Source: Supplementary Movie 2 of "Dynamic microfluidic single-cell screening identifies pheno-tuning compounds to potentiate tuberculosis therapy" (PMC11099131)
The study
The authors grow bacteria as flat microcolonies in a 32-condition microfluidic device, switch the medium to different compounds, and measure the level of a DNA-damage-response reporter and how much it varies between cells.

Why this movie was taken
It shows examples from the screen in Mycobacterium smegmatis carrying a recA transcriptional reporter (RecA-GFP) and a constitutive mCherry. In the matching figure, cyan is RecA-GFP and red is phase contrast (not mCherry); the movie looks the same. Ten panels (two rows of five), apparently one per condition: DMSO (negative control), mitomycin C (MIT, a DNA-damaging positive control), moxifloxacin (MOX), isoniazid (INH), and test compounds M01, M02, M04, M06, B02 and F05. Panel order is not stated. Stages: growth in 7H9 medium (4-6 h), subinhibitory compound (6 h), 7H9 wash (6 h). The top-right label reads 7H9 at the start and end. Clock in hours:minutes, 00:00 to 17:30 or 18:00 depending on panel; images taken every 20 or 30 min. Scale bar 5 µm.

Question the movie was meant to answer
Do RecA-GFP brightness, its cell-to-cell variation, and microcolony growth change across the stages, and do the panels differ?

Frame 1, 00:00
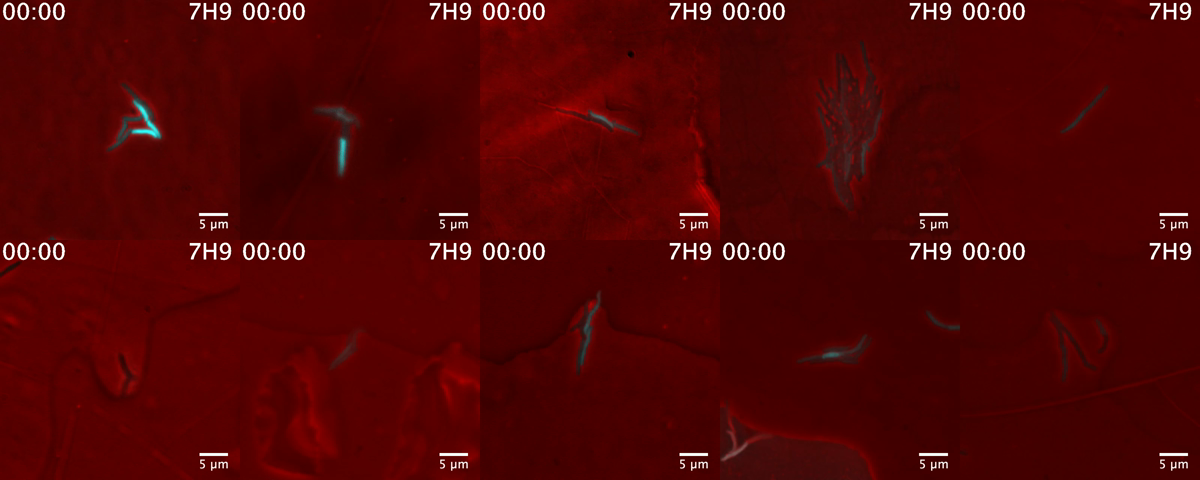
These are *Mycobacterium smegmatis* rods, which extend from their poles and usually divide within about three hours in rich medium. They are held flat so that each founder's descendants stay together as a microcolony. When DNA is broken or replication stalls, RecA coats the exposed single strands and promotes LexA self-cleavage, which derepresses SOS genes including *recA* itself; in mycobacteria PafBC also drives *recA*. RecA-GFP here reports *recA* promoter activity, so it lags the damage and, if the GFP is stable, fades mainly as growth dilutes it. The experiment will ask how compounds shift this response and its spread between cells. Mitomycin C crosslinks DNA and moxifloxacin traps gyrase on it, whereas isoniazid blocks mycolic acid synthesis.

At time zero the cells are in 7H9, before any compound. Most panels hold only one or a few rods, though one already has a crowded microcolony. The response is already uneven: in the close-up, a few bright segments adjoin much dimmer neighbours, and the next panel has one bright rod beside dim ones. This probably reflects sporadic endogenous damage or inherited GFP, and it cannot be a drug effect. The sharp angles between adjoining rods fit the V-snapping known after mycobacterial division. Starting numbers and brightness differ, so each panel is best compared with its own baseline.

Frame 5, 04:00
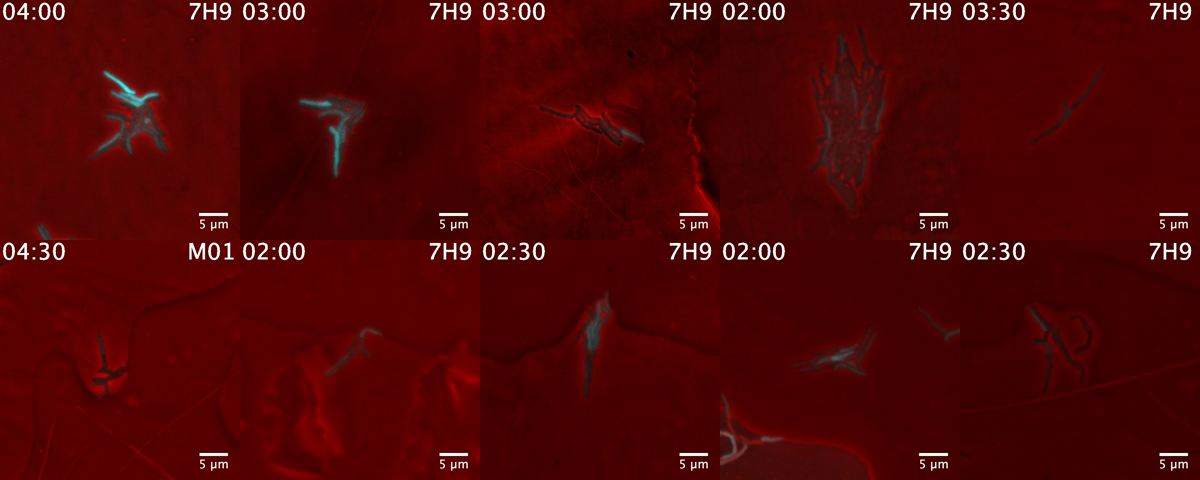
The cells are growing on 7H9, and their DNA-damage response flickers on and off in individual lineages without any drug. Growth is clear in the founder groups: the bright group goes from a few rods to a branching microcolony by 04:00, its daughters splayed at angles as polar extension and division push them apart. The lone rod also grows and divides: its line of cells stretches from about 11 to 19 µm by 03:30, and by 02:30 a daughter projects at an angle from the middle.

RecA-GFP does not move in step between relatives. In the third panel, the bright central cell fades as it grows and divides, while the end cell brightens by 03:00. In the second, the bright rod dims while a neighbour above it lights up. Dilution explains part of the fading, but a fall of about half within 1 to 1.5 hours is faster than a three-hour cycle, so GFP turnover probably adds to it. The brightening needs new *recA* transcription, perhaps after spontaneous fork stalling or breakage. Focus shifts cannot easily explain opposite changes side by side. This strengthens the sporadic-damage reading over inheritance alone.

One panel has just switched to M01 (04:30). Its cells remain dim, but that is too early to judge a lagging reporter.

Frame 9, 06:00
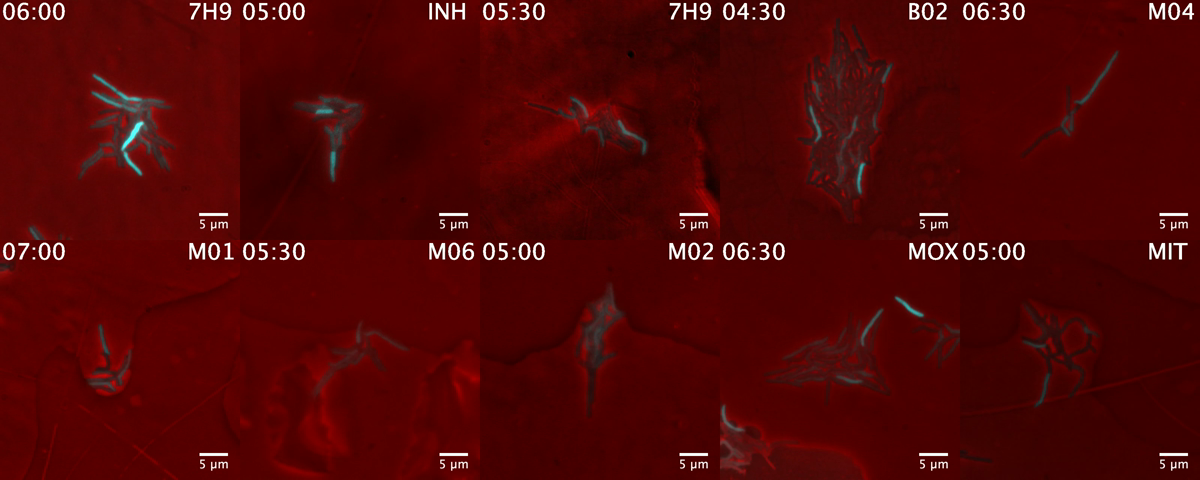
Individual cells are firing SOS/PafBC bursts one at a time, and each burst then subsides. Drug-free cells set the standard: in the first panel, still in 7H9, an old bright rod loses at least a third of its signal between 05:00 and 06:00 with little lengthening, so GFP turnover probably adds to dilution. A pair of central cells meanwhile goes from dim to the brightest in the panel.

The moxifloxacin panel could mislead. Its two bright rods are already lit at 06:00, still labelled 7H9, after a three-hour gap in its clock, so that induction preceded the drug; the microcolony expanded over the gap. At 06:30 moxifloxacin has only just arrived.

Other brightening falls nearer a switch. In the B02 panel, edge cells on both flanks were already rising at 02:30 in 7H9, so B02 did not start those bursts; another edge cell brightens between 03:30 and 04:30, after the switch. One M04 cell lights at 04:30, peaks at 05:30 and is dimmer by 06:30. M01 cells rise modestly by 07:00, although they were out of focus at 06:00. One mitomycin cell is lit at 05:00, its neighbours still dim. Most cells stay dim, so these could be early drug damage or chance bursts. Under INH and M02, only just begun, no general rise appears.

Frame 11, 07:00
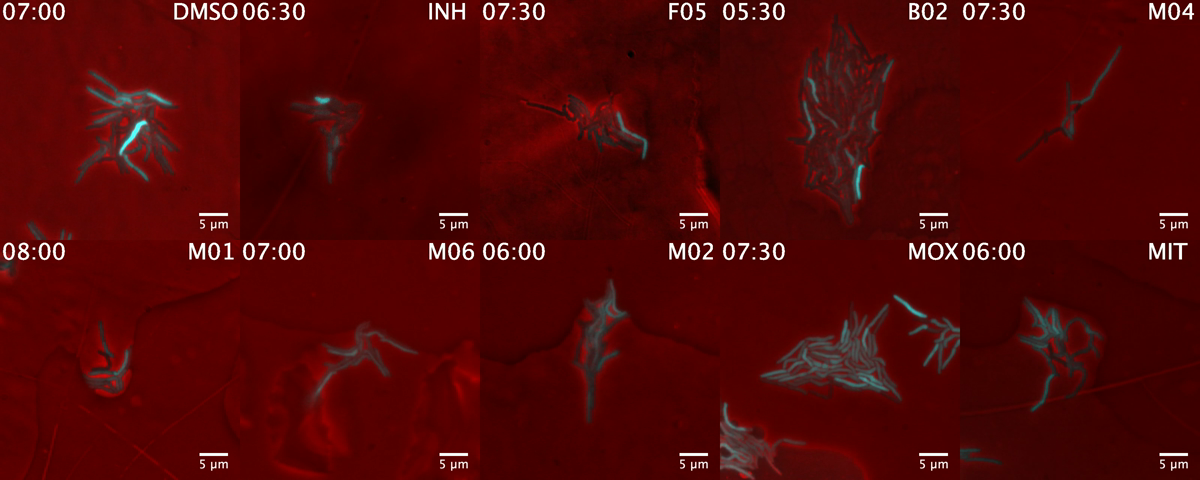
The two known DNA-damaging drugs now switch on the *recA* response across whole microcolonies, rather than one cell at a time. Under moxifloxacin most cells are dim at 06:30, rise slightly by 07:00 and nearly all are brighter by 07:30. Trapped gyrase probably breaks DNA or stalls forks in every replicating cell, and the delay fits the time needed to make and mature GFP. Sharper focus may add some contrast. The mitomycin cells follow the same course, with most brightening between 05:30 and 06:00, as expected if crosslinks block replication. Levels still differ between siblings, and the moxifloxacin microcolony is still expanding.

DMSO cells keep the sporadic pattern: one central rod stays very bright, an upper cell lights up and older bright rods fade. Under INH a short upper cell, dim at 05:00, is strongly lit by 06:00, while the cell just below it and the old lower rod fade, so there is no shared induction. Those cells lose about half their signal in an hour although the microcolony barely grows, so RecA-GFP is being lost by turnover or leakage, not only by dilution. The M04 cell has fallen from its 05:30 peak and levels off, so its flash was transient. M02 and M06 edge upward, and B02 and F05 cells remain uneven.

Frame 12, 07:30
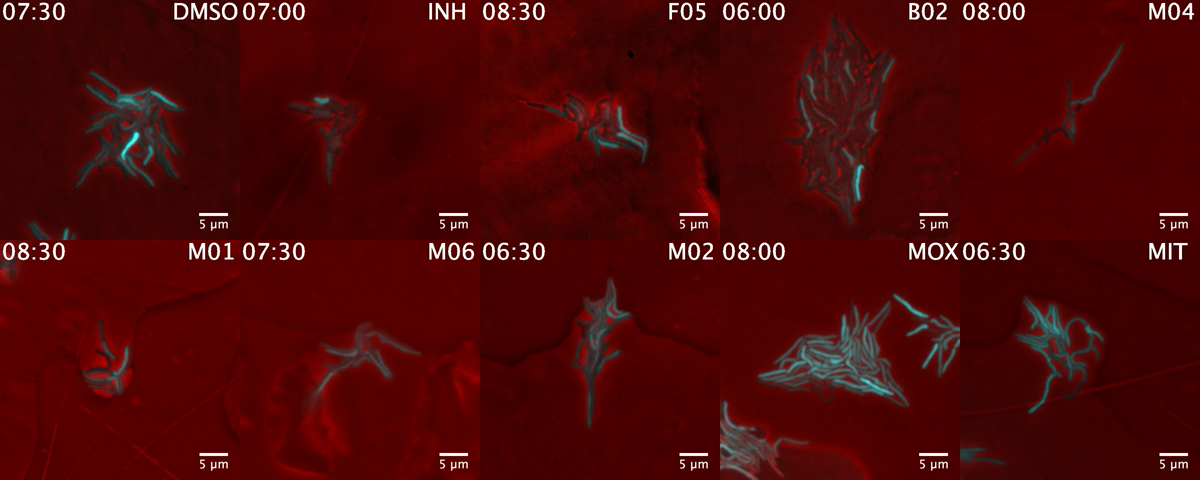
Moxifloxacin and mitomycin keep driving *recA* transcription across their microcolonies. Nearly every moxifloxacin cell brightens again by 08:00, and the mitomycin cells do so by 06:30. A continuing rise means new RecA-GFP is being made faster than it is lost or diluted, so damage is probably persisting or accumulating. Siblings still differ, perhaps because they had different numbers of active forks when the drug arrived.

Under DMSO the response stays confined to single cells. The very bright central rod now looks shorter, and a curved, moderately lit cell lies beside it. Division and snapping apart could explain this, but the second cell is clearly dimmer, so a separate chance burst in a neighbour is also possible.

B02 now lights more interior cells while many stay dark, and a few F05 cells strengthen over an hour, so both responses are patchy. The lit INH cell loses nearly a third of its signal in 30 minutes with no visible growth, so its burst has ended and the reporter is being lost; no sibling replaces it, consistent with a drug that attacks the wall rather than DNA. M01, M02 and M06 cells continue a slow rise under their compounds, still far below moxifloxacin and mitomycin.

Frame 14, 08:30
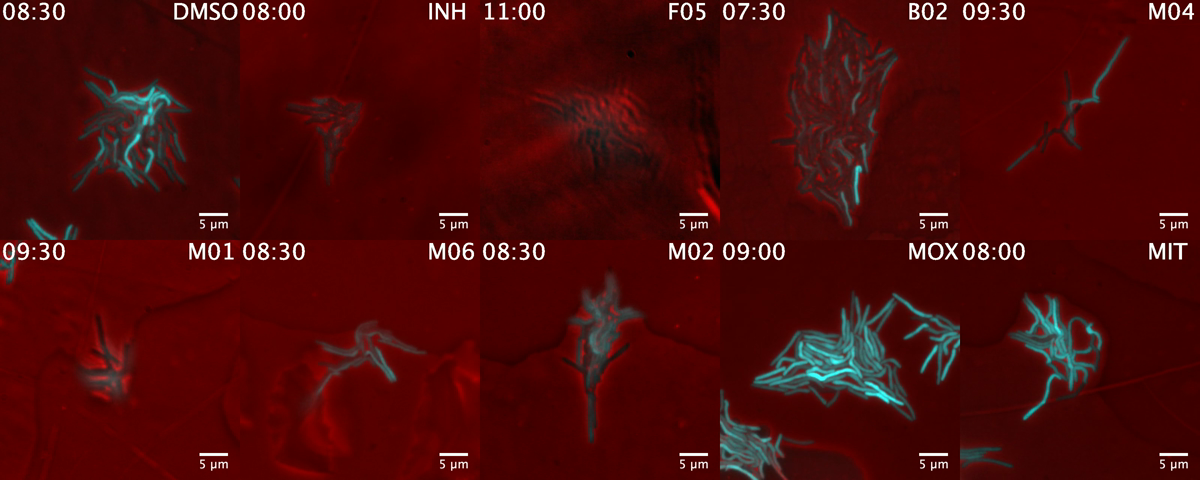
Moxifloxacin cells are still making RecA-GFP faster than it is lost or diluted, and the spread between siblings is widening. Nearly all of them brighten from 08:00 to 09:00, but a few along the lower side pull well ahead. Those cells probably carry more breaks or activate *recA* more strongly. The microcolony's outline expands only slightly, so slower dilution probably helps GFP accumulate. Mitomycin cells brighten strongly between 06:30 and 07:30, and the brightest are still climbing at 08:00, so their synthesis has not yet come into balance with loss.

Under DMSO the long-lit central rod dims while a cluster of upper cells brightens. Drug-free bursts can therefore involve several neighbours, perhaps a shared lineage, although overlapping cells may add their light.

B02's lit cells along one flank fade by 07:00 as others light in the interior and on the opposite flank, so bursts change hands while one edge cell stays bright. The lit INH cell returns to near its neighbours' level. Under M04 the upper cell and its kinked partner brighten again by 09:30, and a cell at the far end of the group begins to rise.

M01 cells, in focus and still under the drug at 09:00, have clearly brightened, two of them curved, and several F05 cells are lit at 09:00. Defocus prevents judging F05 at 11:00 and M01 at 09:30. M06 cells rise further together.

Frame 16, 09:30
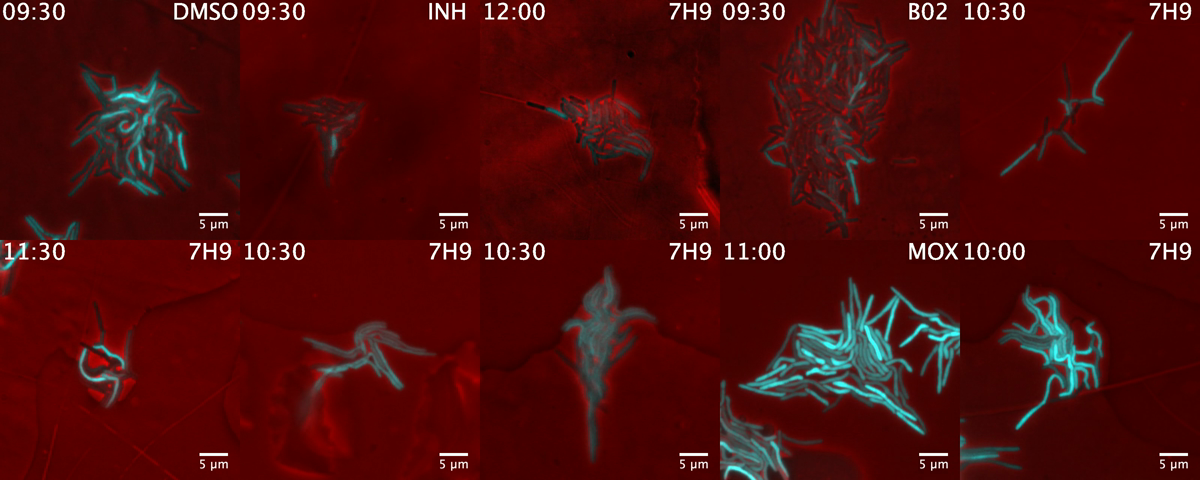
Mitomycin cells keep inducing as the drug is washed out. At 10:00, newly in 7H9, they are brighter than at 08:30, most strongly on one side, so synthesis still exceeds loss, as expected if crosslinks remain unrepaired; stable GFP alone would not raise the signal. Several have lengthened and buckled without obvious division, suggesting that DNA damage has blocked division while the wall still grows.

Moxifloxacin cells, still exposed, also lengthen, and the brightest climb further to 11:00 while the typical cell levels off. A central cell unremarkable at 09:30 now outshines its siblings, so strong induction arises in different cells at different times.

Four test compounds now show more than chance single cells. M06 cells brighten together by 10:30, M02 cells are also brighter, though blurred, and under M04 the upper cell, its kinked partner and the far end cell all rise by 10:30. M01 has bright, curved cells beside a dark one at 11:30, extending the rise already seen under the drug.

B02 cells keep multiplying, and their bright edge cell fades. The INH microcolony barely expands, fitting impaired wall synthesis, but one lower cell lights at 09:30 without its neighbours. DMSO bursts still come and go. Back in focus and in 7H9, F05 cells are mostly dim, although the microcolony is clearly larger than at 09:00.

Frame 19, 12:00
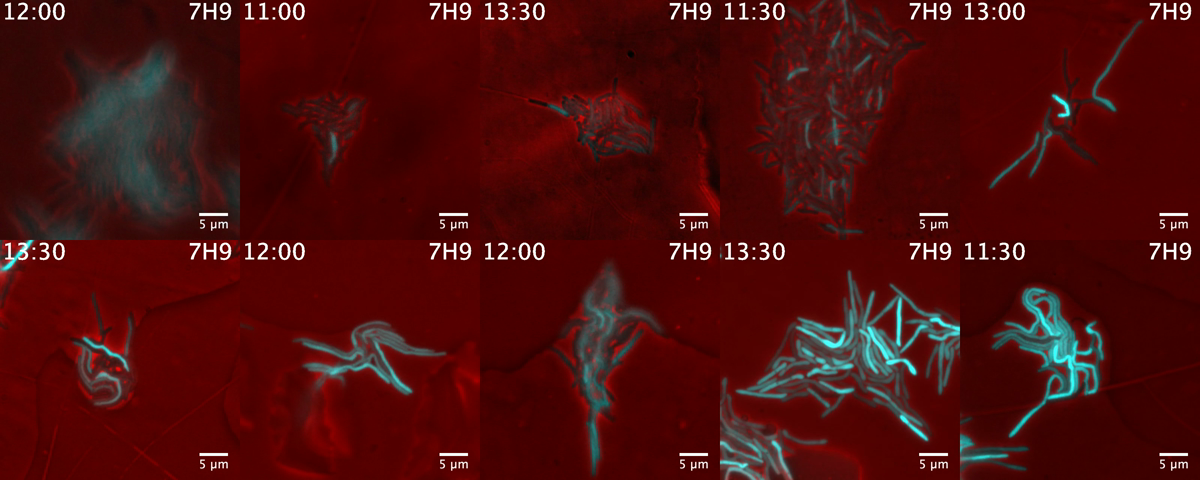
After drug removal, moxifloxacin siblings diverge: some shut down or lose their RecA-GFP while others keep inducing. By 12:30, now in 7H9, a once-bright chain along the lower side has faded, yet a central group, an isolated rod and the chain's outermost cell are brighter, and hold to 13:30. The microcolony barely expands, so dilution alone cannot explain the fading; GFP turnover, or leakage from dying cells, may contribute. Bleaching alone would not spare neighbours. Persistent induction probably marks cells with unrepaired breaks.

Mitomycin filaments keep brightening to 11:30 and loop further, so both induction and growth without obvious division outlast the drug.

The M02 and M06 responses reach their highest so far after washout, at about 11:00 and 12:00. Isolated outer filaments share the rise, so it is not just overlap in the crowded centres. In M04, one short, curved cell lights strongly by 11:30, far above relatives that are themselves moderately lit: late damage or a chance burst. One M01 cell stays lit as its coiled neighbour fades.

B02 cells keep multiplying, with scattered lit interior cells. INH cells, just washed, still barely expand; one stays lit. F05 cells hold an almost unchanged arrangement from 12:30 to 13:30. DMSO is defocused at 12:00, so its dimming is uninterpretable.

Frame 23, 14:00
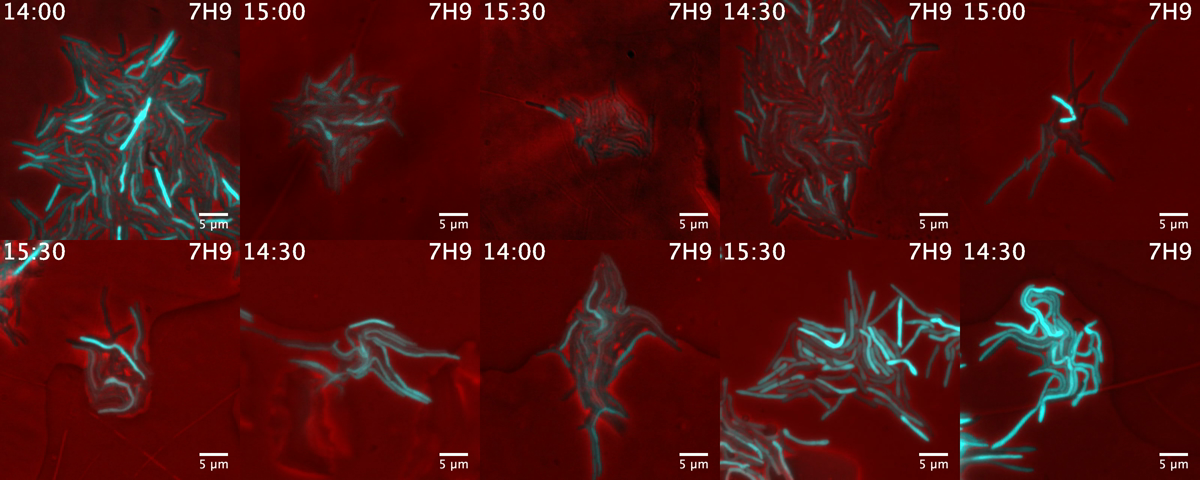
Isoniazid-treated cells have resumed growth after washout. The first cells push out of the edge by 11:30 to 12:00, one of them lighting up as it does, and after a recording gap the microcolony is much larger at 14:30. Cell-wall inhibition therefore looks largely reversible here. Typical RecA-GFP, which had sunk under the drug, returns to about its pre-drug level, and several cells are lit, so the old lower cell no longer stands out. Renewed replication and transcription would produce this; it is no damage surge.

DMSO cells, refocused by 12:30, are still multiplying with sporadic bursts. The bright upper rod gives way to dimmer rods and a lower chain fades, while a rod beside it brightens through 14:00.

The DNA-damaged colonies recover less. Most moxifloxacin cells dim slowly to 15:30 with little expansion, but a few stay bright, so the response is declining unevenly. Mitomycin filaments are brightest at about 14:00, hours after the drug left, and lengthen, with a new stub beside one long filament by 13:30. Their *recA* expression clearly outlasts exposure, probably because crosslinks remain.

The M04 curved cell stays bright and bends into an angle as it lengthens, while its relatives fade. M02 cells dim from their peak. B02 cells mostly dim while still crowding, F05 stays nearly static, and M01 keeps its lit cell.

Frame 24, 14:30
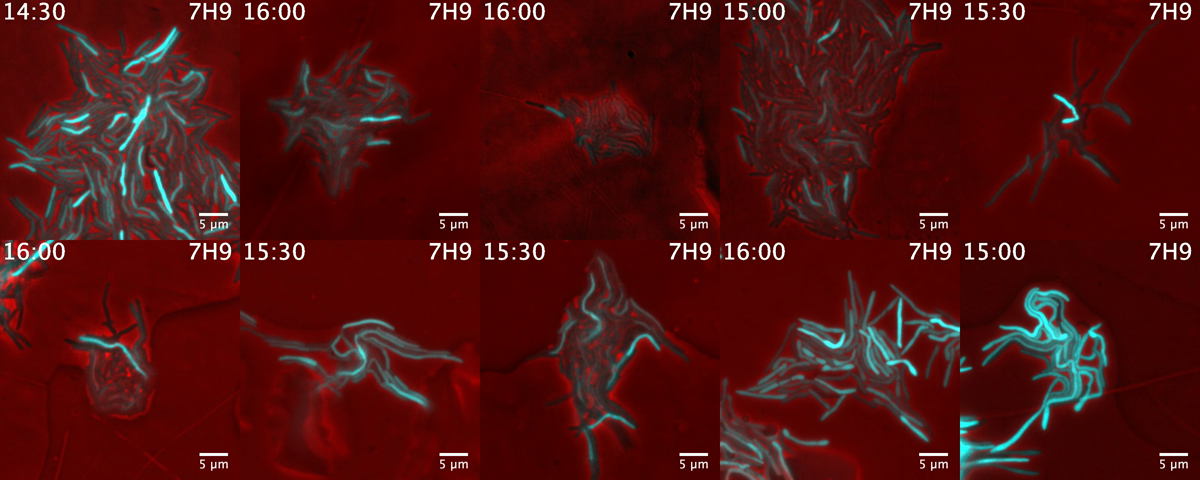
Late after washout, the *recA* response still fires in single cells, including without drug. Under DMSO, a curled cell beside the long, persistently lit central rod goes from faint to clearly bright along one arc in 30 minutes. A left-hand pair also strengthens, while at the lower left one rod dims as the rod next to it rises. Opposite changes in touching cells point to local *recA* activation, probably from chance replication damage, rather than a shared signal or focus.

The regrowing INH microcolony behaves the same way: between 15:00 and 16:00 one edge rod becomes strongly lit and a second, nearby, lights too, while most relatives stay moderate. Resumed replication seems to bring the chance bursts back, although delayed drug stress could contribute. M02 gains brighter peripheral cells between 14:00 and 15:30 as its interior dims. Hours after washout this could be delayed damage, but DMSO shows that chance bursts suffice.

Moxifloxacin and mitomycin cells barely change, so their raised RecA-GFP outlasts exposure. Because bursts in other panels fade within an hour or two, continued synthesis probably sustains it, at least in mitomycin. M01 keeps its lit cell while the coiled one fades further, and M04's angled cell stays bright.

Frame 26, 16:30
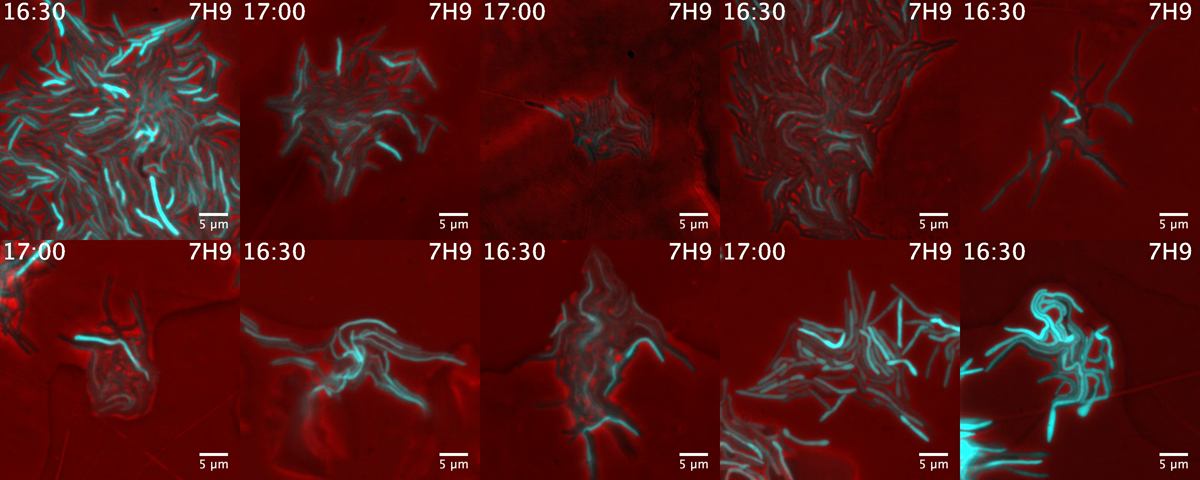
Under DMSO, cells with a prolonged *recA* response can keep growing while division seems to stall. One very bright rod stretches from about 8 to 11 µm between 14:30 and 16:30 with no visible division, while its dim neighbours multiply until the microcolony nearly fills the view. SOS-linked division block, probably after chance DNA damage, would explain this. The other long, bright central rod loses its distinct signal by 15:30, and a new lit knot appears nearby at 16:30, so bursts keep moving between cells, though overlap may boost the knot.

M04's angled cell starts to fade but is still the brightest there at 16:30, while a lower rod brightens slightly, arguing against focus alone. The angled cell has grown as it fades, so dilution contributes.

Mitomycin cells stay bright. One long filament reaching a neighbouring group at 15:00 is gone by 16:00, probably detached or swept away; the stub already growing beside it remains and lengthens. A second tip balloons into a rounded swelling, perhaps where a filament that cannot divide has a weakened wall. Moxifloxacin cells barely change, so their response outlasts washout. INH cells keep expanding with scattered lit rods. In F05 a few cells lengthen and light by 17:00, a first sign of renewed activity. The coiled M01 cells look brighter at 16:30, but overlap and blur limit that reading.

